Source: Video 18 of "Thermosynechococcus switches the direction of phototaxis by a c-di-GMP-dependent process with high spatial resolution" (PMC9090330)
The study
The authors film single cells of the rod-shaped cyanobacterium Thermosynechococcus vulcanus on glass under coloured light, and test how photoreceptors, the second messenger c-di-GMP and type IV pili (thin surface filaments that bacteria can extend and retract) take part in light-directed movement.

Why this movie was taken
To see pilus filaments directly in living cells. The cells carry a cysteine in the major pilus subunit (PilA1 S114C), labelled with DyLight488 maleimide. The image is greyscale epi-fluorescence with 488 nm laser excitation and a ×40 objective, at 45 °C on a glass surface; bright signal is mainly the dye. Single panel, 26.0 × 19.5 µm (480 × 360 pixels, about 0.054 µm per pixel). A clock at lower right runs from 0.00 to 7.85, presumably seconds; 158 frames, so about 0.05 s apart by the clock (the methods say 0.1 s). No lateral light stimulus is stated for this movie.

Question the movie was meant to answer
Where on the cell are labelled filaments seen, how do they change over time, and how does this relate to the cell's position and orientation?

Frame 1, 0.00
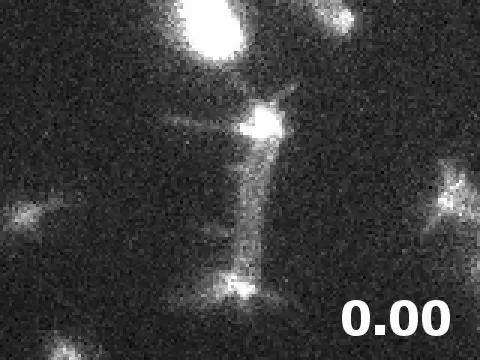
The central cell is a rod-shaped cyanobacterium about 10 µm long, lying on glass with type IV pili deployed at both ends. These pili are polymers of PilA1. In well-studied type IV systems, the motor ATPase PilB adds subunits at an envelope-spanning base to extend the filament, and PilT removes them so that it retracts; cyanobacteria carry both motors (PMC12288463). A tip that sticks to the surface turns retraction into a pull on the cell body. Maleimide dye on the PilA1 cysteine makes these normally invisible filaments visible, so the movie can test which pole deploys them, in which direction, and whether the cell moves when they shorten.

Right now, labelled PilA1 is concentrated at the two poles, with only weak signal along the cell body, suggesting that the pilus machines or their subunit pools are mainly polar. From the brighter pole, one filament reaches about 4 µm out, nearly perpendicular to the long axis, and a shorter one points obliquely away on the other side. The opposite pole carries a fainter, more diffuse spray to both sides, probably several pili blurred together or out of focus. Two faint, short filaments also leave one flank, on the side of the long filament, so deployment is not strictly polar. With pili at both poles and pointing sideways, the cell could be pulled across its long axis. A single frame cannot show whether any pilus is extending, retracting or attached.

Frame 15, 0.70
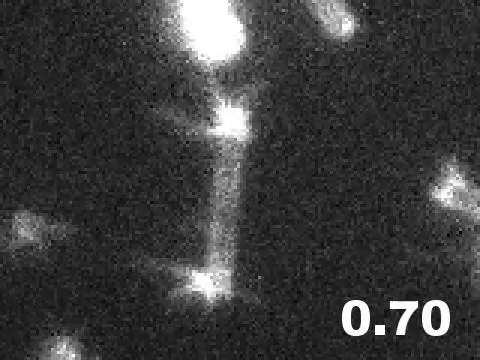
The cell is walking sideways: it keeps its long axis roughly perpendicular to travel and shifts about 1.6 µm in 0.7 s (about 2 µm/s) toward the side bearing the long filament, while the bright neighbour stays put, which rules out stage drift. The poles do not advance in strict unison. Late in the interval the brighter pole steps first, briefly straightening the cell, then the other pole catches up, as if separate pilus groups pull each end.

At the brighter pole, the leading filament first swings and travels forward with its base at nearly constant length, until about 0.45. It then shortens by roughly 1 µm as the pole makes its step and the tip stays within a few tenths of a micrometre, which fits retraction of a pilus that has just gripped the surface, though it also bends and blurs. Meanwhile the opposite pole projects a distinct leading filament, whose tip moves forward faster than its base; this is probably extension, or a pilus swinging into focus. The trailing filament has weakened. The faint filaments along the leading flank are still present in places.

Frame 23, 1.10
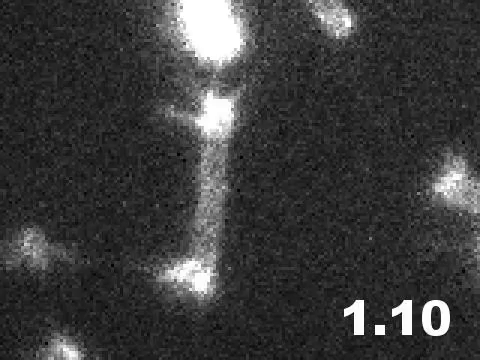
The cell keeps walking sideways at an unchanged pace, about 0.8 µm in 0.4 s (2 µm/s). This time both poles advance together, so the tilt of the rod hardly changes. At the brighter pole, the tip of the leading filament stays roughly in place as the base closes in on it, leaving about 2 µm of the earlier 3 µm. This strengthens the case for retraction of a surface-attached pilus, although the filament flickers and briefly looks forked, so more than one may be involved.

At the opposite pole, the long faint filament disappears and a dense tuft remains on the leading side, while the small trailing filament fades; retraction, bundling or loss of focus could explain this. The cell also slides about 0.4 µm lengthwise toward its bright neighbour. A thin thread spanning that gap early on is possibly a pilus pulling it.

Another, faint cell steps about 1 µm in a different direction, so a shared flow or drift cannot explain both movements.

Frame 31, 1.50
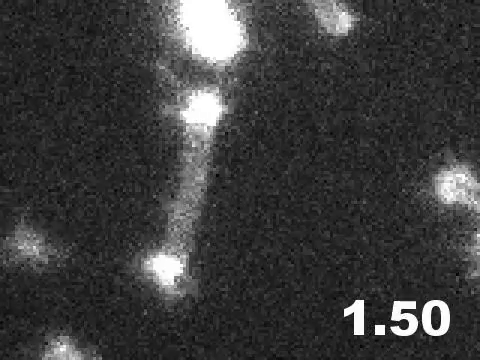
The fainter pole now strides ahead: it advances about 1.8 µm while the brighter pole moves only about 0.8 µm, so the rod swings from roughly 5° to 13° of tilt. Most of the swing comes in the last 0.15 s, when the fainter pole speeds up from about 3 to 7 µm/s and the rod bends slightly. This again argues that each pole is pulled by its own set of pili. The jump may mean load passing to a tighter pilus, or a trailing anchor letting go.

At that pole, the leading tuft's tip advances only about 0.7 µm, so the pole overtakes it and the tuft merges into the polar PilA1 signal. Retraction under load best explains this, though bundling or defocus could add to it. At the brighter pole, the leading filament shrinks to a stub of about 1 µm with its tip nearly fixed, extending the earlier pattern. A faint oblique filament there, pointing ahead and toward the neighbour, becomes clearer, possibly the next one deployed.

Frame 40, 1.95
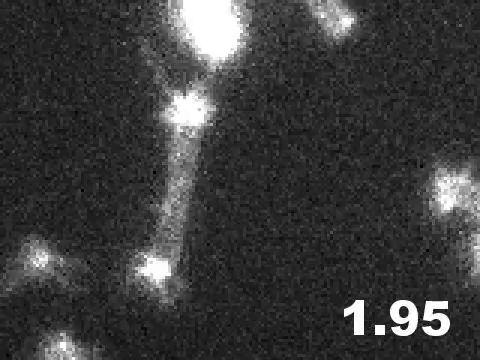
The cell is still walking sideways, but the pace has passed to its other end. The brighter pole advances about 0.8 µm in 0.45 s (1.8 µm/s), while the fainter pole, after its lunge, manages only about 0.6 µm. The rod therefore loses its slight bend and about 1-2° of tilt, consistent with each pole being pulled by its own pili and the lagging end catching up.

At the brighter pole, the leading stub is nearly swallowed as the base reaches its almost stationary tip, probably the end of that retraction. The oblique PilA1 filament, about 3 µm long, swings alongside the bright neighbour and back, so its tip is probably free, not a taut anchor. A short thread bridges to the neighbour, yet the cell no longer slides toward it, so no net pull is evident.

The faint cell ahead sends a thin filament toward the walker by 1.80, then shifts about 0.5 µm that way as the filament becomes less distinct. This order suggests deployment followed by retraction, though attachment is not resolved. The two cells approaching each other again argues against common drift.

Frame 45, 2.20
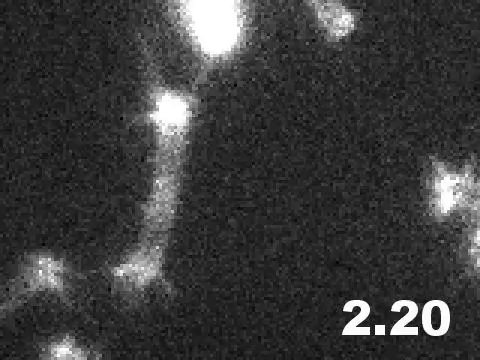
The walker nearly doubles its pace: the poles advance about 0.8-1 µm in 0.25 s (3-4 µm/s), and the tilt hardly changes. The brighter pole speeds up just as its old leading stub disappears, so unseen pili, or the faint thread now reaching out ahead of it, must be pulling, or a trailing tether has let go.

The fainter pole changes form. Its compact PilA1 signal dims and spreads into a wedge toward the faint cell, while a fine thread becomes visible in the narrowing gap between them. New deployment would fit, though defocus could also dim the pole. The rod bends again, with this end ahead of mid-cell, consistent with pulling at the pole. The faint cell, however, shifts mostly parallel to the walker's long axis, so mutual reeling-in is not shown.

The oblique filament keeps swinging, apparently free. The thread to the bright neighbour persists and lengthens as the walker leaves. The neighbour's near end, still until now, also narrows and draws back by about 0.3 µm, away from the walker. The thread is therefore not visibly reeling the two cells together; it is a slack or extending link rather than a firm brake.

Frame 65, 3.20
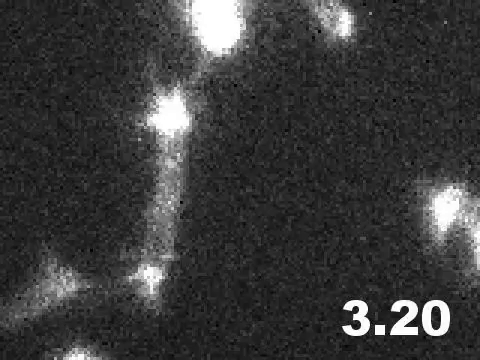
The walk stalls, and the cell gives back ground in slips. Until 2.35 it still edges forward: the fainter pole projects a filament about 3 µm long, almost to the faint cell, and the brighter pole briefly puts out a leading filament of about 1.5 µm. Both filaments then fade, and between 2.35 and 2.45 the fainter pole springs back about 0.6 µm (5-6 µm/s) as the rod straightens. Retraction under load should pull the pole forward, so release of a tensioned pilus, with elastic recoil of the bent cell, fits better.

A second slip follows at the other end. Around 2.80 the brighter pole jumps back about 0.4 µm in 0.1 s while the fainter pole does not, so the rod tilts again, then recovers this ground by 3.20. Net sideways progress is therefore close to zero, as if grips are repeatedly lost and remade. The whole cell also slides about 0.5 µm lengthwise away from the bright neighbour from 2.30 to 3.05. The thread to that neighbour persists at nearly constant length throughout, so it may be a tether about which this pole swings, although tension is unseen; the neighbour's end finishes drawing back by 2.45 and then stays put.

The faint cell advances about 1 µm toward the walker, its pole becoming pointed, with only hazy signal between them; a pulling link is unproven. The oblique filament shortens from about 2.5 to 1.5 µm, as expected if an unattached pilus retracts, though defocus is possible.

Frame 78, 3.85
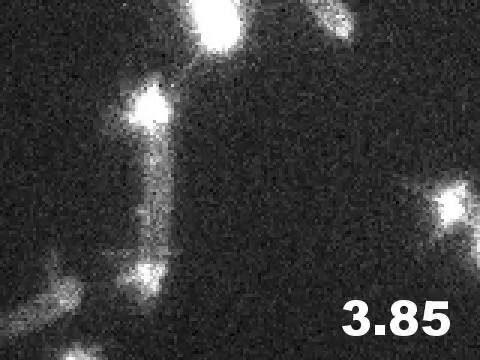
The walk resumes, but only at the brighter pole. This pole advances about 1 µm while the fainter pole stays within about 0.1-0.2 µm, so the rod pivots and its tilt falls from about 7° to 1°, again as expected if each end has its own pili. The movement is uneven: it slows to a creep by 3.65, then reaches about 3 µm/s. A PilA1-rich wedge grows on the leading side of the brighter pole before this burst, so new pili probably supply the pull. The wedge becomes hazy and moves forward with the pole, so no fixed tip shows the retraction directly.

The oblique filament finishes merging into the polar signal. The neighbour thread remains as its gap widens by roughly 0.4 µm, which weakens my tether idea: it does not hold the pole firmly.

At the fainter pole, leading haze sharpens only at the end of the interval into a thin subpolar filament of about 1.5-2 µm. It points forward without moving that end, so it is probably unattached or counterbalanced, or has only just come into focus. The faint cell blunts and shifts sideways, and the haze between the cells fades, giving no sign of mutual pulling.

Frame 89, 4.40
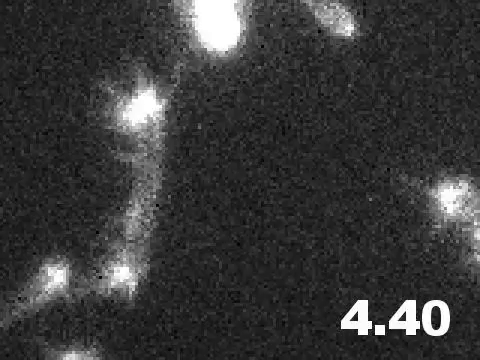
The brighter pole loses its grip, then the walk switches to the fainter pole. Until 4.00 the brighter pole gains another 0.3 µm and swings level with, or just ahead of, the other end. It then snaps back about 0.8 µm in 0.1 s, carrying its leading wedge with it, while the fainter pole stays put. A loaded pilus probably let go. The slip runs toward the bright neighbour, whose thread then briefly fades, so recoil of a stretched thread may have helped, as could the bent rod.

The fainter pole next surges about 1.3 µm in 0.3 s (over 4 µm/s) and the brighter pole follows by about 0.9 µm. The rod bends and its tilt rises from roughly 0° at 4.00 to 7-8°, so pulling again appears to act mainly near the ends.

As the surge begins, a faint PilA1 bridge spans the narrowing gap to the faint cell. A pilus gripping that cell could be reeling the walker in, but the faint cell does not approach in return; it is either anchored or the bridge bears little load. Instead, it moves about 1 µm in the direction its own filament had pointed, while that filament merges into a compact polar spot, as expected from retraction.

At the brighter pole, the wedge opens into several short filaments, with a small tuft on the adjacent leading flank, supporting deployment beyond the pole tip.

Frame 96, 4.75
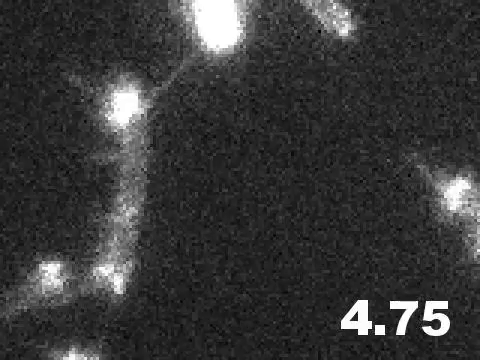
The walk passes back to the brighter pole, which moves about 0.8-0.9 µm in 0.35 s (roughly 2.5 µm/s), mostly before 4.65. The fainter pole advances only about 0.5 µm, so the bend and tilt ease slightly, again as if separately pulled ends are catching each other up.

At the brighter pole, the cluster of short filaments collapses into a compact PilA1 spot while one oblique pilus emerges ahead. Its tip moves farther than its base, so it is probably extending; earlier short pili may have supplied the pull, but none shows a fixed tip. The flank tuft travels with the body, so it is not visibly anchored.

The neighbour thread lengthens by roughly 0.7 µm, from about 2.4 to 3 µm, and becomes sharper and straighter as the walker leaves. It may be paying out new PilA1 or stretching, and still does not stop the pole. The faint cell does not approach, leaving mutual reeling-in unsupported.

A distant cell's filament swings without appreciable displacement of its pole, so it is probably free.

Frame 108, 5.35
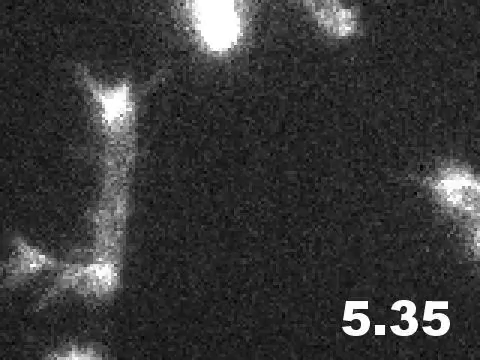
The walk slows to about 1 µm/s, with the two poles advancing roughly 0.4-0.6 µm in 0.6 s. The trailing middle of the rod catches up, so the cell straightens: bending energy is probably released as the pull at the ends eases.

The thread to the bright neighbour bows, and from about 5.25 it no longer visibly reaches that cell, leaving a stub that shortens to roughly 2-2.5 µm. Release followed by retraction fits, though defocus could hide its far end. As the link is lost, the walker begins to slide lengthwise away from the neighbour, by about 0.1 µm. The bowing argues for little tension, but this start of a slide is what release of a weak pull would also produce.

The faint cell stays nearly still until about 5.05, then moves about 1 µm away at 3-4 µm/s. Meanwhile the walker's fainter pole gathers PilA1 into forward prongs, one bridging to the faint cell's pointed pole. The gap does not close, so the bridge is not reeling the cells together; overlapping pili remain possible.

At the brighter pole, the oblique filament thickens into a wedge and swings without clear shortening, probably because several pili now overlap. The flank tuft fades.

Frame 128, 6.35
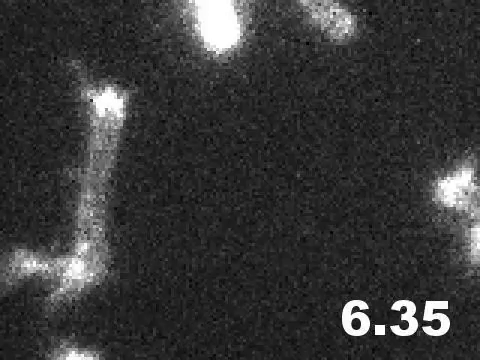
The walk now runs mainly from the fainter pole. That end advances 1 µm or slightly more in 1 s, while the brighter pole stalls until about 5.85 and then gains only about 0.4-0.5 µm, so the rod's tilt increases by a few degrees.

PilA1 at the fainter pole shifts onto its leading side. The bridge to the faint cell sharpens, then shortens and thickens as the gap narrows by over 1 µm. Unlike before, this fits the walker reeling itself toward a nearly stationary cell, though overlapping pili could look the same. A second, oblique prong also shortens, its tip falling back slightly as the base approaches; it may be pulling too, perhaps with some slip.

At the brighter pole, the forward filament lengthens from about 2.8 to 4 µm by 5.70, swings widely, then shortens toward 3 µm and dims. Because its tip sweeps freely while the pole waits, this is probably an unattached pilus extending and retracting, though defocus could alter its apparent length. The neighbour stub shortens away by about 5.65, supporting retraction after release. Over the same time the whole cell slides another 0.2 µm lengthwise away from the neighbour, until about 5.50, and regains this by 5.85. Recoil after the thread let go could cause the slide, but so could the oblique prong, which points the same way.

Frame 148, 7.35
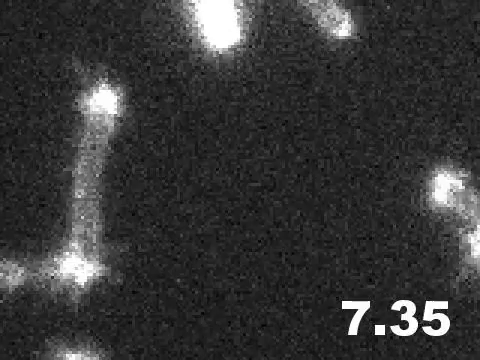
The walk has nearly stalled, probably because leading and trailing pili at the fainter pole now oppose each other. The body and brighter pole advance only about 0.3-0.5 µm in 1 s, the brighter pole mostly before 6.85, while the fainter pole's PilA1 spot stays put. As the body catches up, that signal shifts from its leading side to the pole tip, and from about 6.85 a short trailing spray appears. New deployment there could act as a brake, but its attachment is unseen.

The bridge to the faint cell thins until 6.85, then dims as that cell recedes by roughly 0.6 µm. It no longer pulls the cells together, which weakens my earlier reeling idea; release or a slack link is likelier. The brighter pole's forward filament fades as its polar PilA1 becomes compact, consistent with retraction, though defocus could contribute.

A distant cell opposite shifts about 0.5 µm in the walker's direction as its backward-pointing prong merges into a compact spot. The shortening prong points the wrong way to supply that pull. The bright neighbour stays still, arguing against drift.

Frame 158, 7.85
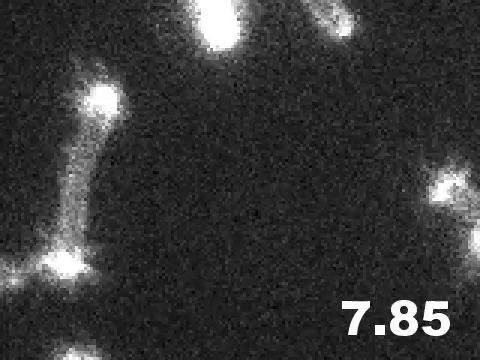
The walker breaks its stall from one end only: the fainter pole steps ahead while the brighter pole holds still, so the rod pivots from about 8° to 13° and curves near the held end. The fainter pole waits until 7.50, moves about 0.4 µm by 7.60 (roughly 4 µm/s), then creeps another 0.2-0.3 µm. This fits a trailing pilus letting go while leading ones are under tension. Thin trailing filaments are still seen just after the step and fade later, so they resisted little by then, which weakens my brake idea or means the brake slipped.

PilA1 regathers on that pole's leading side, and a prong reaches toward the nearly stationary faint cell as the gap closes by about 0.6 µm. Reeling toward that cell is plausible again, though attachment remains unseen.

The brighter pole's faint leading spray brings no advance, so it is probably unattached or counterbalanced. Across the clearing, another cell's polar PilA1 loosens into short projections without the pole moving, so visible pili alone do not produce travel.

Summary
*Thermosynechococcus* walks on glass by deploying PilA1 filaments, mainly from both poles, and probably by retracting those that grip. The central rod kept its long axis roughly crosswise to travel and moved about 9 µm net in 7.85 s toward one side, with brief backward slips, while the bright neighbour shifted only about half a micrometre near 2.2.

The brighter pole's long leading filament first moved forward with its base; from about 0.5 to 1.9 its tip then stayed within about 0.3 µm while the pole advanced roughly 3 µm onto it. This is the best evidence for attached retraction, at roughly 2 µm/s, matching the walking speed.

The poles then took turns. The fainter one lunged by 1.50, both advanced by 2.20, and the walk stalled until 3.20 while each pole slipped back once. The brighter pole moved until 4.00, snapped back about 0.8 µm, and the fainter one surged by 4.40. After 4.75 progress slowed, with a near stall by 7.35 and a final step of the fainter pole. Other filaments swung or shortened without moving the cell, so they were probably unattached.

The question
The movie answers partly. Location is clear: labelled filaments arise chiefly at both poles, often sideways (0.00, 5.35), with fainter ones along the leading flank (0.00, 4.40). Over time they lengthen, swing, shorten, and merge into compact polar PilA1 signal, within tenths of a second to about a second.

The relation to position is suggestive. At the brighter pole, PilA1 beside the cell is three to four times stronger on the leading than the trailing side during the steady early walk, and about equal in the 2.5-3.0 stall, though the neighbour's glow adds to the trailing side by then. The 0.5-1.9 sequence links shortening to movement. Unequal advance of the poles changes the tilt (13° at 1.50, near 0° at 4.00, 13° at 7.85). However, trailing filaments also occur, some bursts show no fixed tip, and attachment, individual pili and defocus remain unresolved. Light control is not tested.

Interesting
1. Sideways walking needs more than choosing a pole: each pole must favour one of its own sides. Other work describes this species as bipolar, with asymmetric activation within a single pole (PMC12288463). Here the leading-side bias at both poles agrees, while their unequal steps (1.50, 4.40, 7.85) suggest that pulls are coupled only through a flexible body. The unequal stepping is clear; independent control is uncertain. Tracking both poles in many cells, with local laser ablation of pili at one pole, would test it.

2. Threads appear to span gaps between cells (2.20, 5.80), yet one lengthened as the walker left and another shortened only sometimes as the gap closed. When the first lost contact near 5.2, the walker slid about 0.3 µm away lengthwise, so it may have carried a little load. They could be weak cell-cell contacts or chance overlaps; I have low confidence in any pulling. Differently dyed cells mixed together, filmed in TIRF and with a retraction mutant, would show whose pili connect.

3. Forward bursts reach 4-7 µm/s, faster than the roughly 2 µm/s shortening, and poles snap backward by 0.4-0.8 µm within about 0.1 s (2.40, 2.80, 4.05). Sudden release of tensioned pili could explain both, with moderate confidence; *Pseudomonas aeruginosa* alternates pilus pulls with much faster slingshots (PMC4263163). Faster imaging with traction-force measurement, or on surfaces of different adhesiveness, could separate release from rapid retraction.

